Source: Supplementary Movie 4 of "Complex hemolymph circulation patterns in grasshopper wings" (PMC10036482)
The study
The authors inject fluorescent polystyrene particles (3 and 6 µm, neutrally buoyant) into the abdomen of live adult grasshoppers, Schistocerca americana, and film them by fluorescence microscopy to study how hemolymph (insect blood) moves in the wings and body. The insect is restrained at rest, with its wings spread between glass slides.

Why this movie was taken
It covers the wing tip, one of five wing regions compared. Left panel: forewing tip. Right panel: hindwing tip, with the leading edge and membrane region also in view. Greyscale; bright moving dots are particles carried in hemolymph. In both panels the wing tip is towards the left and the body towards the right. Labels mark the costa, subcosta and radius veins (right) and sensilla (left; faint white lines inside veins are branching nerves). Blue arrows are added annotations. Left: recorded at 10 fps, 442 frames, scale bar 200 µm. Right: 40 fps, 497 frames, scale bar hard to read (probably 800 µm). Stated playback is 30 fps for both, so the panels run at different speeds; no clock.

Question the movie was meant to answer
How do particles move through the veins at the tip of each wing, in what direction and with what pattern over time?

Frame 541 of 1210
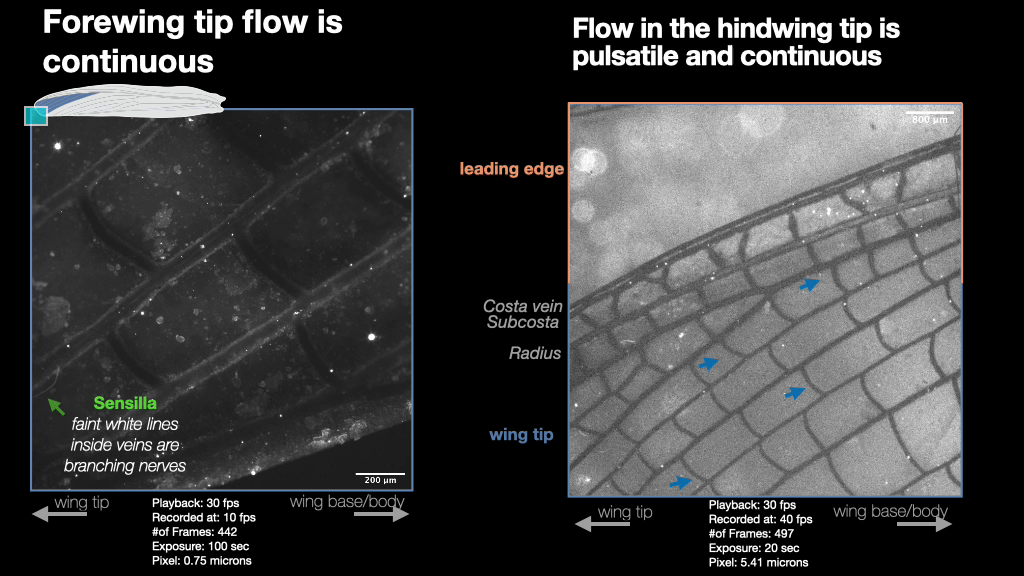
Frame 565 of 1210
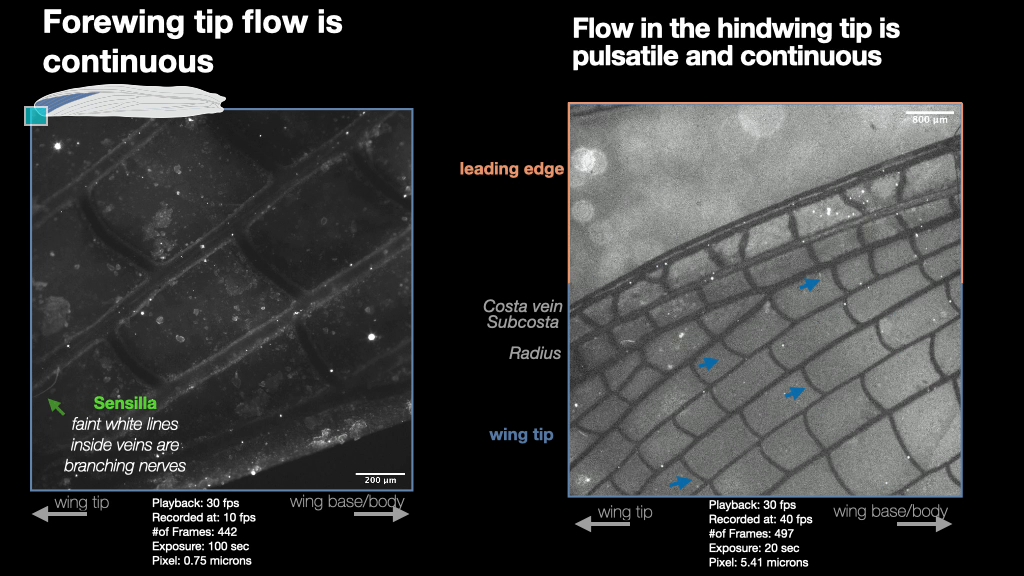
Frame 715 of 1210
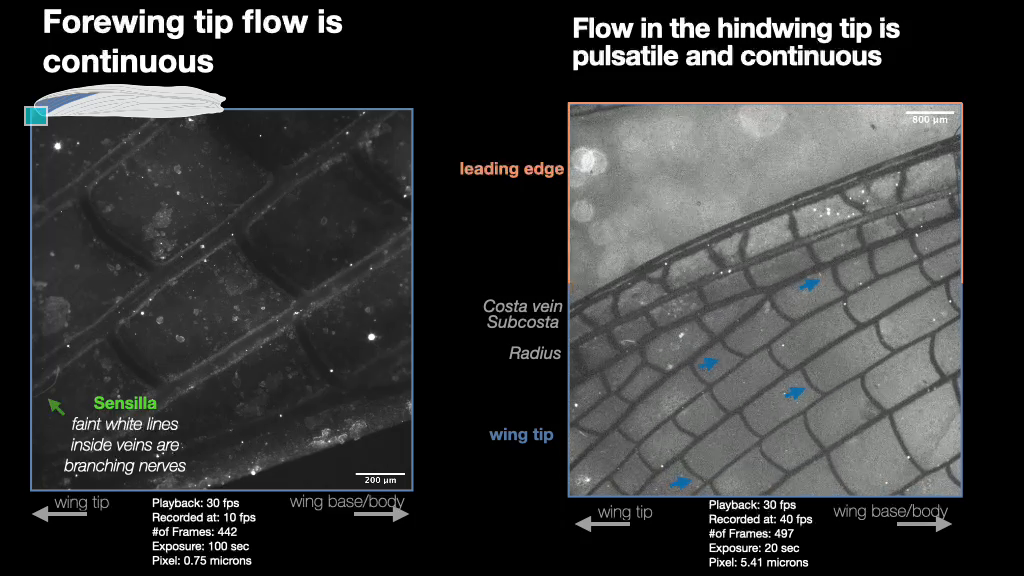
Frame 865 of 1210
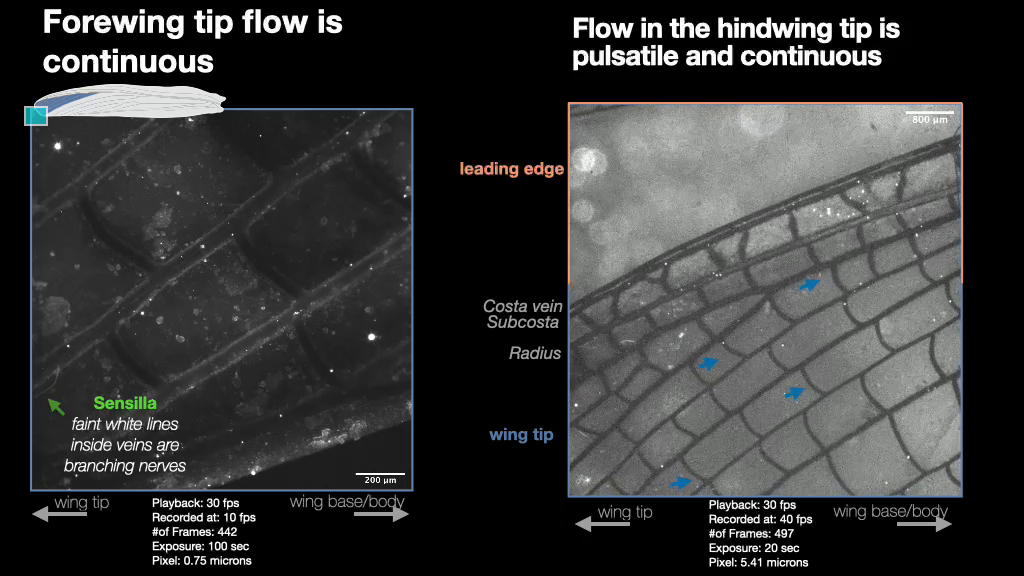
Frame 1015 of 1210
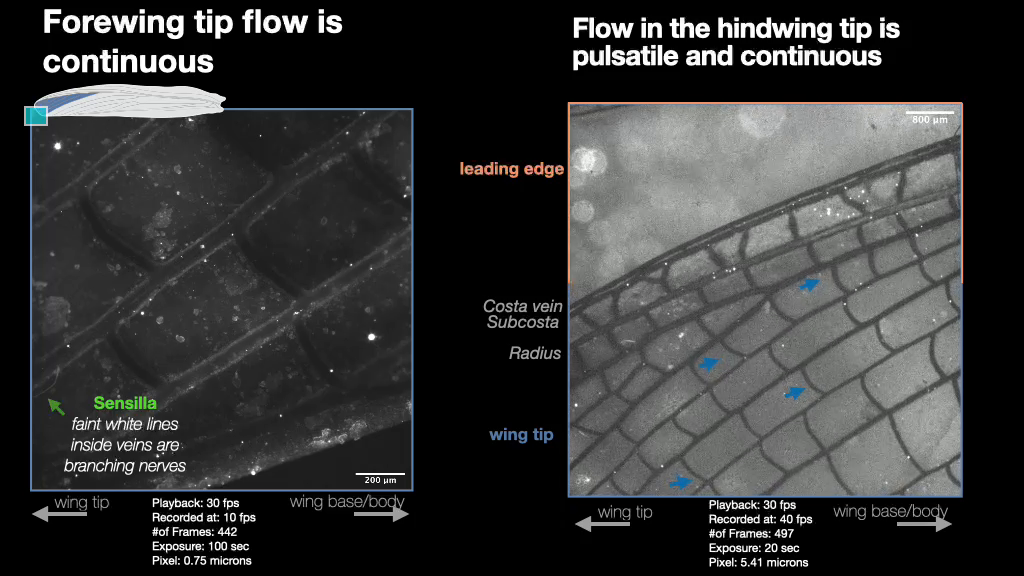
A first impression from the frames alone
Two neighbouring leading-edge veins surge in opposite directions at the same moment, twice. Seen: at about frames 605-645 and again at 944-985, marginal-vein particles jump tipward (about 0.5-0.6 mm) while those in the next vein jump toward the body (up to about 0.75-1 mm). One pressure push from the body into both veins would move both tipward, so a simple push does not explain this. Inference: a single suction stroke at the base of the second vein could pull it baseward and draw marginal hemolymph tipward around a distal loop. Alternatives are a push in the margin balanced by return, or tracheal volume change inside the veins. I saw no particle cross the leading-edge cross-veins between the two, so the connection is not shown.

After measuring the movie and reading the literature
Neighbouring wing veins surge in opposite directions together
In two movies of resting grasshopper wings, all eight pulses that pushed blood toward the tip along the front edge (one of them weakly) came with blood in a main vein just behind moving toward the body, but a third movie did not show this.

What could not be tested comes first: no pump, spiracle or vein base is in view, so the cause is open, and one of the other movies does not show the pattern.

The observation itself is real. In 12.4 seconds of live footage of the hindwing tip (frames 565-1062) there are two surges, about 8.6 s apart. In both, particles along the front margin jump toward the tip while particles in the next long vein jump toward the body. Kymographs make this plain. Margin steps are about 37-62 px and second-vein steps up to about 63 px, roughly 0.6-1 mm.

Wing movement does not explain it. The field shifts only about 0.1 px, in one direction, in step with each surge. The empty background shifts as well, so this may be the whole preparation being nudged by a body movement, perhaps breathing; that is inference.

The pattern repeats in Supplementary Movie 2, from the forewing. Costa and subcosta particles surge tipward and the vein behind the membrane moves baseward in six of six surges, one of them weak. The total is eight of eight, in three panels of two movies; the number of animals is unknown. In one panel the rear vein lags by about 0.2 s, so 'together' is not exact. Against generality, Supplementary Movie 3, from the hindwing membrane, shows about seven pulses in which membrane and radius particles move together, and its right panel shows subcosta particles moving baseward.

Vein names are uncertain. By likeness to Movie 3, the Movie 4 margin bundle may hold costa and subcosta, making the second vein the radius. That is inference.

A single equal push into both veins is ruled out. The first reader's suction loop remains possible but is not shown. The rear vein later creeps tipward while the margin stands still, so the two are not simply in series; no particle crossed; and neither vein leads consistently. Tracheal swelling is known to move hemolymph baseward in butterfly wings, but no width change was found here at this coarse scale.

The paper describes pulses and reversals within veins, yet says costa, subcosta and radius all lead into the wing, and Figure 3d viii draws tipward arrows on both veins in what appears to be this field. What is left as new is the opposed, time-locked pairing of two neighbours. I did not find it in the open papers searched; older classics could not be checked.

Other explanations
1. The first reader's suction at the rear vein's base, pulling margin hemolymph round a distal loop (about 0.25). For: opposed and near-simultaneous motion in a connected network. Against: during the slow return rear-vein particles go tipward while the margin is still, so they are not one closed series loop; no crossing particle was seen; in the Movie 2 right panel the rear vein lags the front by about 9 frames (~0.2 s), though in Movie 2 left, surge 3, the rear particle starts slightly earlier (about 931 against 937). Order therefore does not decide.

2. A push into the margin with return through the rear vein (about 0.25). For: front travel is larger in the Movie 2 right panel (68-99 px against 15-18 px). Against: slow rear return with a still margin.

3. Independent pulsations coinciding (about 0.03). 8 of 8 argues against it; so does costa/radius r=-0.81, beyond all circular shifts tested, but that overlap holds only two surges and so is weak alone.

4. Whole-wing or stage motion, tracking or display artefact (<0.02): rejected by opposite signs within one frame and ~0.1 px field shift.

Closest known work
Nearest, PMC10036482 (source, opened): reversals within single veins and tracheal compression with pulses, from the same recordings. Left as new: that the reversals in two adjacent leading-edge veins are opposed and time-locked.

PMC6987309 (opened, passages): butterfly wings; tidal flow in a radial vein tied to tracheal volume (expansion: tip to base; contraction: base to tip), about once every few minutes. Same: reversible baseward movement in a tracheated vein. Differs: much slower, and no opposed neighbour. It also describes scent-pad flow in by the costal vein and out by another vein, but unidirectional.

PMC8444497 (opened, passages): oscillatory flow in Lepidoptera; cites Wasserthal on antagonism between hemolymph transport and tracheal ventilation. No opposed neighbours in the passages read.

PMC6465363 (not opened, abstract only): functional compartments in a beetle hemocoel could allow unequal pressures.

Arnold's and Wasserthal's older papers were not reachable, so absence from print is not proven.

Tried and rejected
- Repeated or spliced frames: panel static outside 565-1062, live within.
- Drift as the cause: far too small, but in phase with surges.
- Raw margin-profile changes at both surges vanished after sub-pixel registration: they were image shift, not tracheal change.
- Onset lag: Movie 4 within a few kept frames; Movie 2 right, radius about 9 frames late; Movie 2 left, surge 3, radius slightly early. No consistent leader.
- Automatic linking mixed particles; its pooled margin velocities in surge 2 are unreliable. Guided tracks that swapped are flagged.
- Against me on paper: Movie 2 subcosta/radius r=-0.10 and left pair r=-0.30. Those tracks visibly hopped between particles and were replaced by per-surge tracks and kymographs, but no corrected correlation was computed.
- The third long vein in Movie 4 barely moves, so the opposition is between two veins only.
- Side branches: tracked particles drift slowly with no surge-locked crossing.
- A check crashed; rerun as a check. Movie 2 scale is by eye (~13.7 um/px).

